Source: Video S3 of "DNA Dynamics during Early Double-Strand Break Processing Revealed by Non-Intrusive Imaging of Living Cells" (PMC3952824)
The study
The authors tag DNA next to a cut site for the HO endonuclease, at the MAT locus on chromosome III of living haploid budding yeast (Saccharomyces cerevisiae). They film the tags to follow how DNA ends are processed after a double-strand break. Galactose is used to switch on HO.

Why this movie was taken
It is a control without a break. Control cells were kept in their overnight growth medium without galactose; the strain is not stated for this movie, but is probably wild type. Only the red channel is shown. ParB1-mCherry binds the INT1 sequence, inserted 76 bp from the cut site, and gathers there into a fluorescent focus; unbound protein gives background signal. Images were extracted from 3D stacks (the methods give 36 planes, 0.2 µm apart, 400 ms exposure); the type of projection is not stated. The printed clock is in minutes, from 10 to 43, apparently about 3 min per frame; its zero point is not stated. Scale bar 2 µm according to the caption, although this would make the cells unusually large.

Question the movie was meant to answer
How does the INT1-mCherry focus behave under repeated imaging when the DNA is not cut?

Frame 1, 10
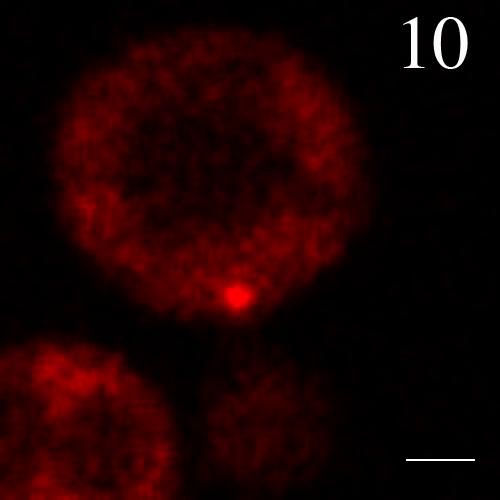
The living yeast cell carries one INT1 sequence beside MAT on chromosome III, and ParB1-mCherry marks it. In work on this type of tag, a few ParB dimers bind their specific sites and recruit many more onto the flanking DNA, so a small insert becomes a visible focus. This assembly needs double-stranded DNA. After an HO cut, resection turns the end into single strands and should strip ParB1 away, dimming the focus. Without galactose HO should stay off, so any fading here must have another cause, such as bleaching, axial movement or changing ParB1 supply.

At this point the locus appears intact and loaded with ParB1: the large cell holds one compact focus, far brighter than the unbound protein around it. A single focus fits one copy of the locus, or two sister copies too close to resolve. Unbound ParB1 fills the peripheral cytoplasm and is sparse in the centre, probably because a large vacuole occupies it. That vacuole may also press the nucleus, which is not separately marked, toward the cell edge where the focus lies. The focus faces a faint, smaller body that could be a bud or a neighbour; no neck is clear. The adjacent cell contains diffuse ParB1 but no distinct focus in the part shown.

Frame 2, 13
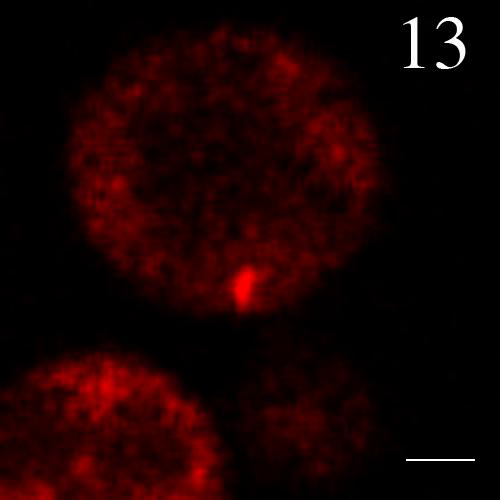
The locus keeps its ParB1 through this interval: the INT1 focus stays far brighter than the unbound pool, as expected if the flanking DNA remains double-stranded. The focus has changed from round to elongated, roughly perpendicular to the cell edge, but is still one continuous body. The chromatin probably moved while the stack was being collected (about 14 s at the stated settings), smearing one locus across planes. Two sister copies beginning to separate, or a stretched ParB1-coated segment, could look the same. If sisters are separating, two foci should resolve later; if it is motion, the focus should become round again.

After allowing for the cell's own drift, the locus shifted only a few tenths of a micrometre by the printed scale, consistent with confined chromatin motion. The faint small body moved with the neighbouring cell, farther than the focus-bearing cell, which weakens the idea that it is this cell's bud.

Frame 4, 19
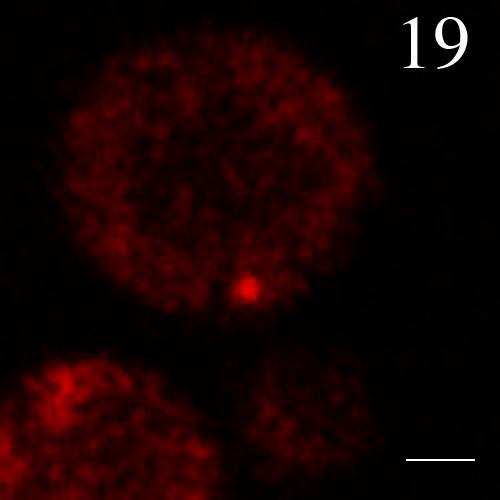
The INT1 locus is still carrying ParB1, and its focus has become round and single again. This favours motion during the stack over separating sisters or a lasting stretch of the ParB1-coated DNA, although two unresolved copies remain possible. The intervening frame, clock 16, adds no evidence about how long the elongated shape lasted: it repeats the clock 13 picture, printed about 12% dimmer. Relative to the drifting cell, the locus moved about 0.4 µm by the printed scale, mostly along the cell edge, as expected for tethered chromatin jiggling within the nucleus.

The focus is smaller, and its peak and the unbound ParB1 in the same cell have both dimmed by roughly an eighth since clock 13. A shared loss argues against resection, which should deplete the focus selectively. Because the repeated picture dimmed by the same fraction with no biology behind it, display scaling alone could account for this; bleaching or a change in focal depth is possible but not needed.

In the neighbour, the brightest patch of diffuse ParB1 shifted along the periphery farther than the cell itself moved, probably because cytoplasm was displaced around a moving vacuole or the cell rotated. It still shows no distinct focus.

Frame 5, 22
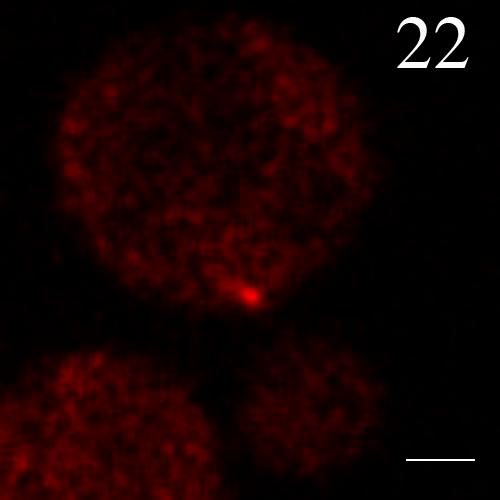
The INT1 locus remains loaded with ParB1: its core is as bright as at clock 19, while the unbound pool in this cell has fallen by about a fifth, so nothing suggests the selective loss expected from resection. If anything, the core stands out more from its surroundings. Unbound ParB1 in the neighbour fell less, so depth or redistribution within this cell probably contributes, beyond any bleaching or display change.

The locus shifted roughly 0.5 µm relative to the cell by the printed scale, bringing it closer to the cell edge. That still fits confined chromatin motion, plus some rotation of the nucleus or cell.

A dim tail now runs from the focus obliquely into the cell. Because the focus was round 3 min earlier, this is probably another brief smear from movement during the stack. A sister copy should look comparably bright unless it lay out of focus, and unbound ParB1 in the nucleus could also contribute.

In the neighbour, the bright peripheral patch of diffuse ParB1 has faded into a more even pattern, showing that it was not a stable DNA-bound focus. Cytoplasm or vacuole rearrangement, or a change in depth, could explain this.

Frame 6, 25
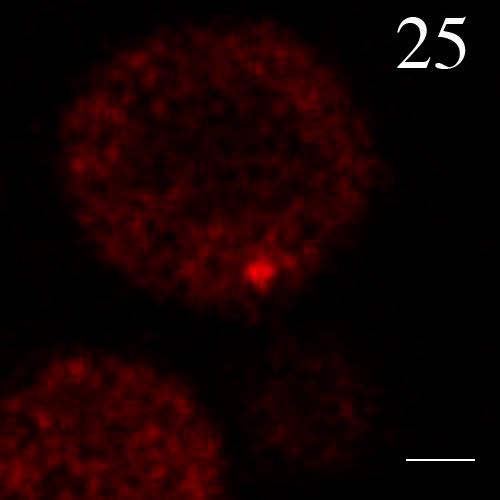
The INT1 locus is still one ParB1-coated body and has moved back into the cell, about 0.7 µm by the printed scale after allowing for slight cell drift. This is the largest step so far, and its inward part slightly more than undoes the previous approach to the cell edge. That fits chromatin wandering within a limited volume, perhaps with the nucleus shifting or rotating too; without a nuclear marker these cannot be separated.

The oblique tail has gone and no second focus has appeared where it lay, which weakens the separating-sister explanation. The focus is now broader, with a short point toward the cell edge, and its peak is about as bright as before, so its total signal has risen. ParB1 therefore shows no net loss of the kind resection should cause. A sideways smear would spread a fixed signal and lower its peak, so a more favourable depth explains the gain better; extra binding cannot be excluded.

Unbound ParB1 has recovered slightly in this cell and is unchanged in its neighbour, but has faded strongly in the small body. Bleaching should not act on one body alone, so that body probably shifted in depth.

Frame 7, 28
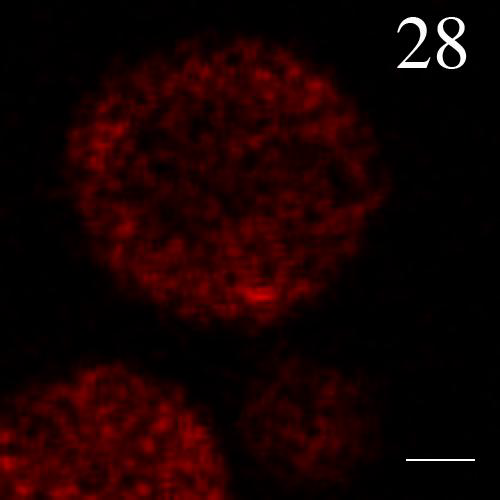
The INT1 locus still holds a visible ParB1 focus, but for the first time it clearly dims without the unbound pool. The focus has flattened into a short streak along the cell edge; its peak is down by about a fifth and its total signal by nearly half, while diffuse ParB1 is slightly brighter in all three bodies. Bleaching alone should not spare the unbound protein, so it explains this step poorly.

Selective loss is what resection would produce, but HO should be off, and a leaky cut cannot be judged from one frame. More probably, the locus now lies at a less favourable depth. Motion during the stack may have shaped the streak, but simple sideways smearing should spread the signal rather than remove so much of it. The small body's return supports a depth change. Recovery of the focus would favour depth or motion; continued fading would point to real ParB1 loss.

All three bodies shifted in the same direction, so much of the displacement is stage drift. Relative to its cell, the locus moved only about 0.3 µm by the printed scale, mainly along the cell edge, consistent with confined chromatin motion. No second focus has resolved.

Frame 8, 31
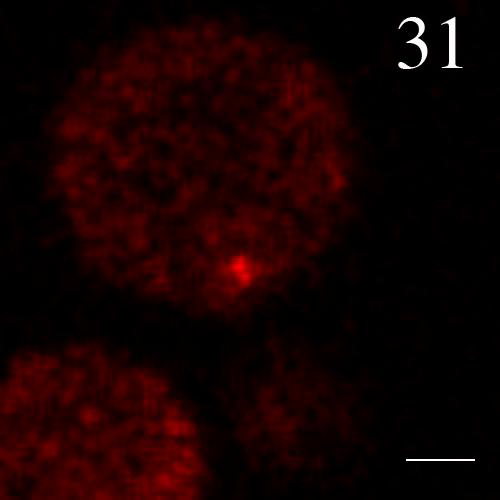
The INT1 locus did not lose its ParB1: the focus has recovered within about 3 min and again stands far above the unbound pool. Resection would not be expected to reverse and reload ParB1 that fast, so the dip at clock 28 was most likely motion or depth, as suspected. Unbound ParB1 fell in this cell, and less clearly in the others, while the focus rose. More ParB1 supply therefore cannot explain the recovery, although depth and bleaching may both contribute to the diffuse loss.

The focus now has two touching, unequal lobes about 0.4 µm apart by the printed scale. One locus caught at two positions during the stack could produce this, as could two sister copies just separating. The sister explanation is open again, but needs lobes that persist or move apart.

After the shared drift of all three bodies, the locus moved only about 0.2–0.3 µm, mainly inward, so it remains confined near the same edge.

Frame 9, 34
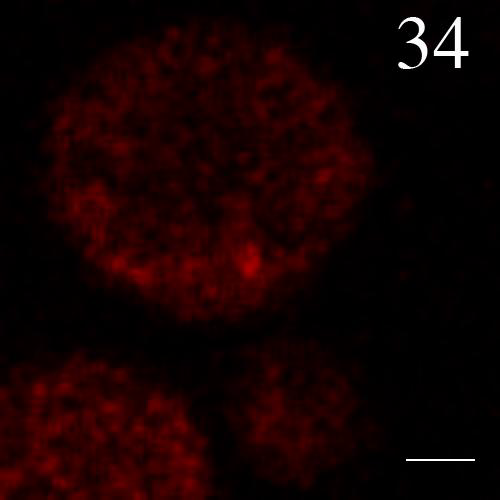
The INT1 locus still holds ParB1, but its focus has dimmed again, by about a third at its peak and two-fifths in total, while the unbound pool has not: diffuse ParB1 is similar in this cell, locally brighter along the cell edge, and clearly brighter in the small body. As at clock 28, bleaching alone fits poorly. Because that dip reversed, another change in depth or motion during the stack is more likely than resection with HO off. The small body's clearer outline and the focus-bearing cell's slightly broader one support a depth shift, but only recovery would exclude real ParB1 loss.

The focus is now a short streak pointing into the cell, with its brighter part edgeward, whereas the inner lobe was brighter at clock 31. Two sisters remain possible, but they have not resolved into separate foci; one moving locus explains the changing shape as well.

Relative to the drifting cells, the locus moved about 0.4 µm by the printed scale, obliquely: partly inward and partly along the cell edge. This is within its earlier range of steps.

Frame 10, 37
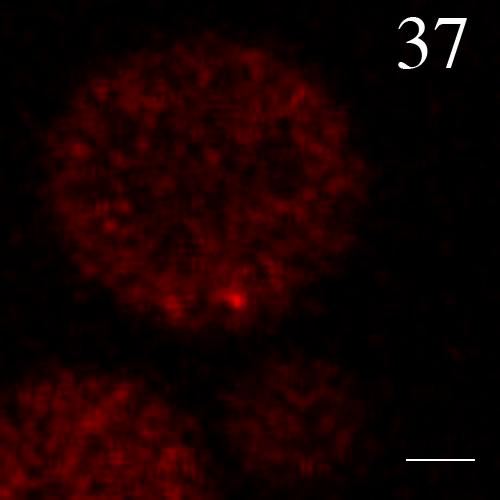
The INT1 locus has again kept its ParB1: the focus has regained a compact, bright peak, about a quarter above clock 34, while the unbound pool in this cell is only slightly brighter. The recovery is partial, because the total signal in the focus rose much less than its peak and remains well below clock 31. Much of the change is therefore the same ParB1 gathered into a tighter spot, as expected if the streak at clock 34 was partly motion; the missing signal could reflect depth, bleaching or a modest loss of ParB1. A rising peak argues against progressive resection but does not settle whether the full coat is present.

The streak has become one main focus with a dim shoulder along the cell edge, so sister copies have still not resolved. A weaker patch farther along the edge resembles other uneven diffuse ParB1 and is probably not a second locus.

After allowing for the cell's drift, the locus moved about 0.75 µm by the printed scale, more along the cell edge than toward it, and about as far as at clock 25. It remains at the same side of the cell, so confined chromatin motion still fits, but a step this size probably includes movement or rotation of the nucleus or cell. The printed scale makes this cell about 9 µm across, whereas haploid cells are usually about 4–5 µm (PMC9883461), so the true step may be considerably smaller.

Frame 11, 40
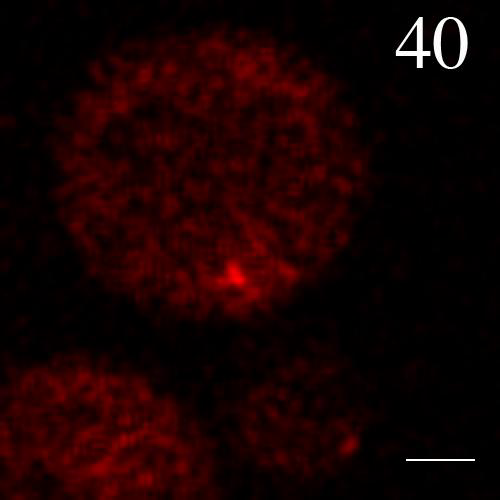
The INT1 locus still holds a strong ParB1 focus at clock 40: its peak is brighter than 3 min ago by nearly a fifth, while the unbound pool in this cell rose only slightly. Further recovery makes depth or motion the likelier cause of the dip at clock 34. It is not proof of a full ParB1 coat, because the total signal relative to unbound protein is still below clocks 25 and 31; bleaching or a modest loss remains possible. The focus is broader and irregular, with short extensions but no comparably bright second peak, so motion during the stack still explains it better than separating sisters. The weaker patch along the edge is gone, as expected for uneven diffuse protein. A haze around the focus may be unbound ParB1 in the nucleus.

After the shared drift of the cells, the locus moved inward about 0.4 µm by the printed scale, undoing the edgeward part of its last step, as confined motion predicts.

The small body now shows a compact ParB1 patch at its far edge, dimmer than the INT1 focus, although its diffuse signal has not risen. This could be its own INT1 locus entering a favourable depth, or a transient accumulation; only persistence would distinguish them.

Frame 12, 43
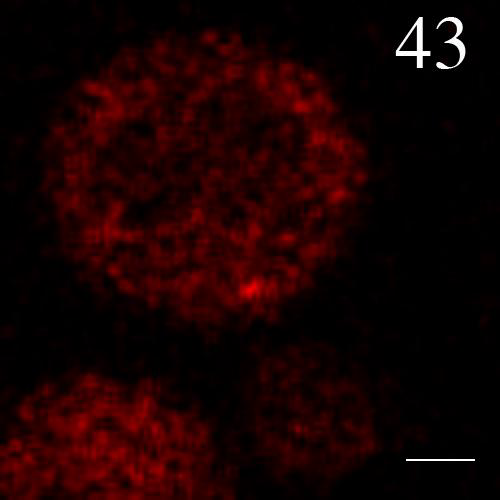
The INT1 locus still carries ParB1 in the last frame. The focus is smaller, with a peak about a tenth dimmer than at clock 40, and its haze has gone, but it remains the brightest point in its cell. Unbound ParB1 has not fallen: it looks grainier and locally brighter around the periphery, while the probable vacuole region is little changed. Bleaching alone fits poorly if the frames share one brightness scale; if they do not, the graininess may mean fewer photons displayed more brightly. A change in depth or motion is also likely, although no later frame can show recovery.

After allowing for cell drift, the locus moved roughly 0.6 µm by the printed scale, obliquely along the cell edge and outward, within its earlier range. No sister focus has resolved in 33 min.

The small body's compact patch is no longer at its far edge. A fainter spot deeper inside could be uneven unbound protein or a moving locus, so a transient accumulation is likely but unproven.

Overall, the focus fluctuates under repeated imaging and tends to be weaker relative to unbound ParB1 from clock 34 onward, but it never disappears as expected if resection had stripped the tag.

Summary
ParB1-mCherry reports one place in the genome: it binds INT1 beside MAT and spreads onto the flanking double-stranded DNA, so many molecules gather into a focus. Resection after an HO cut should remove it, but without galactose HO should stay off. One cell kept a visible ParB1 focus in every distinct picture from clock 10 to 43; clock 16 repeats the clock 13 picture, slightly dimmer. The focus was round at 10, elongated at 13 and round again at 19, when it and the unbound ParB1 had dimmed together. Its peak held at 22 and 25, dipped at 28, recovered by 31, dipped further at 34 and rose again at 37 and 40. That second recovery was partial in total signal, and the focus ended smaller and somewhat dimmer at 43. The dips spared unbound ParB1 and turned upward within about 3 min, so depth or locus motion probably caused them. The locus wandered by up to about 0.75 µm per step on the printed scale but stayed within about 1.2 µm at one side of the cell, probably beside a large vacuole. Its brief elongations and lobes never resolved into two lasting foci.

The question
The movie answers this partly. In the one cell followed, the uncut INT1 focus persists through 33 min of repeated imaging, fluctuating in brightness and shape without disappearing. In the paper's cut cell (Video S1), by contrast, the INT1-mCherry focus is no longer distinct at the end, about 32 min after galactose, although unbound protein and a second tag remain visible. In its uncut continuous stream (Video S2) a focus also fades and brightens again. The recoveries at 31 and 37–40 show that one dim frame does not prove ParB1 loss. However, the focus is generally weaker relative to unbound ParB1 from 34 onward and the images become grainier, so bleaching or modest net loss remains possible. The repeated picture at 16 is printed about 12% dimmer, so brightness is not strictly comparable between frames; the focus is also clipped at 10 and 13. A bleaching rate would need raw intensities from many cells.

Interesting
First, the locus stays on one side of the cell for 33 min. The vacuole may hold the nucleus there while chromatin moves inside it. Confidence is high for the position and low for the cause. The printed scale makes the cell about 9 µm wide, roughly twice the usual haploid size of 4–5 µm (PMC9883461), so true movements may be smaller. A nuclear-envelope marker and a vacuole dye would separate nuclear from chromatin movement.

Second, the neighbour contains ParB1 but shows no distinct focus, and the small body shows only a compact patch at 40 and a fainter spot elsewhere at 43. Their loci may lie outside the planes shown, or ParB1 may load poorly in some cells. I am fairly sure that the neighbour lacks a focus in these images, but not in the whole cell. Complete stacks and a second tag near MAT would test this.

Third, the focus elongates or becomes two-lobed at 13, 31 and 34 without lasting separation. Motion during the stack is likeliest, but closely held sister copies remain possible. Faster stacks, G1-arrested cells and a spindle or bud-neck marker would distinguish these.

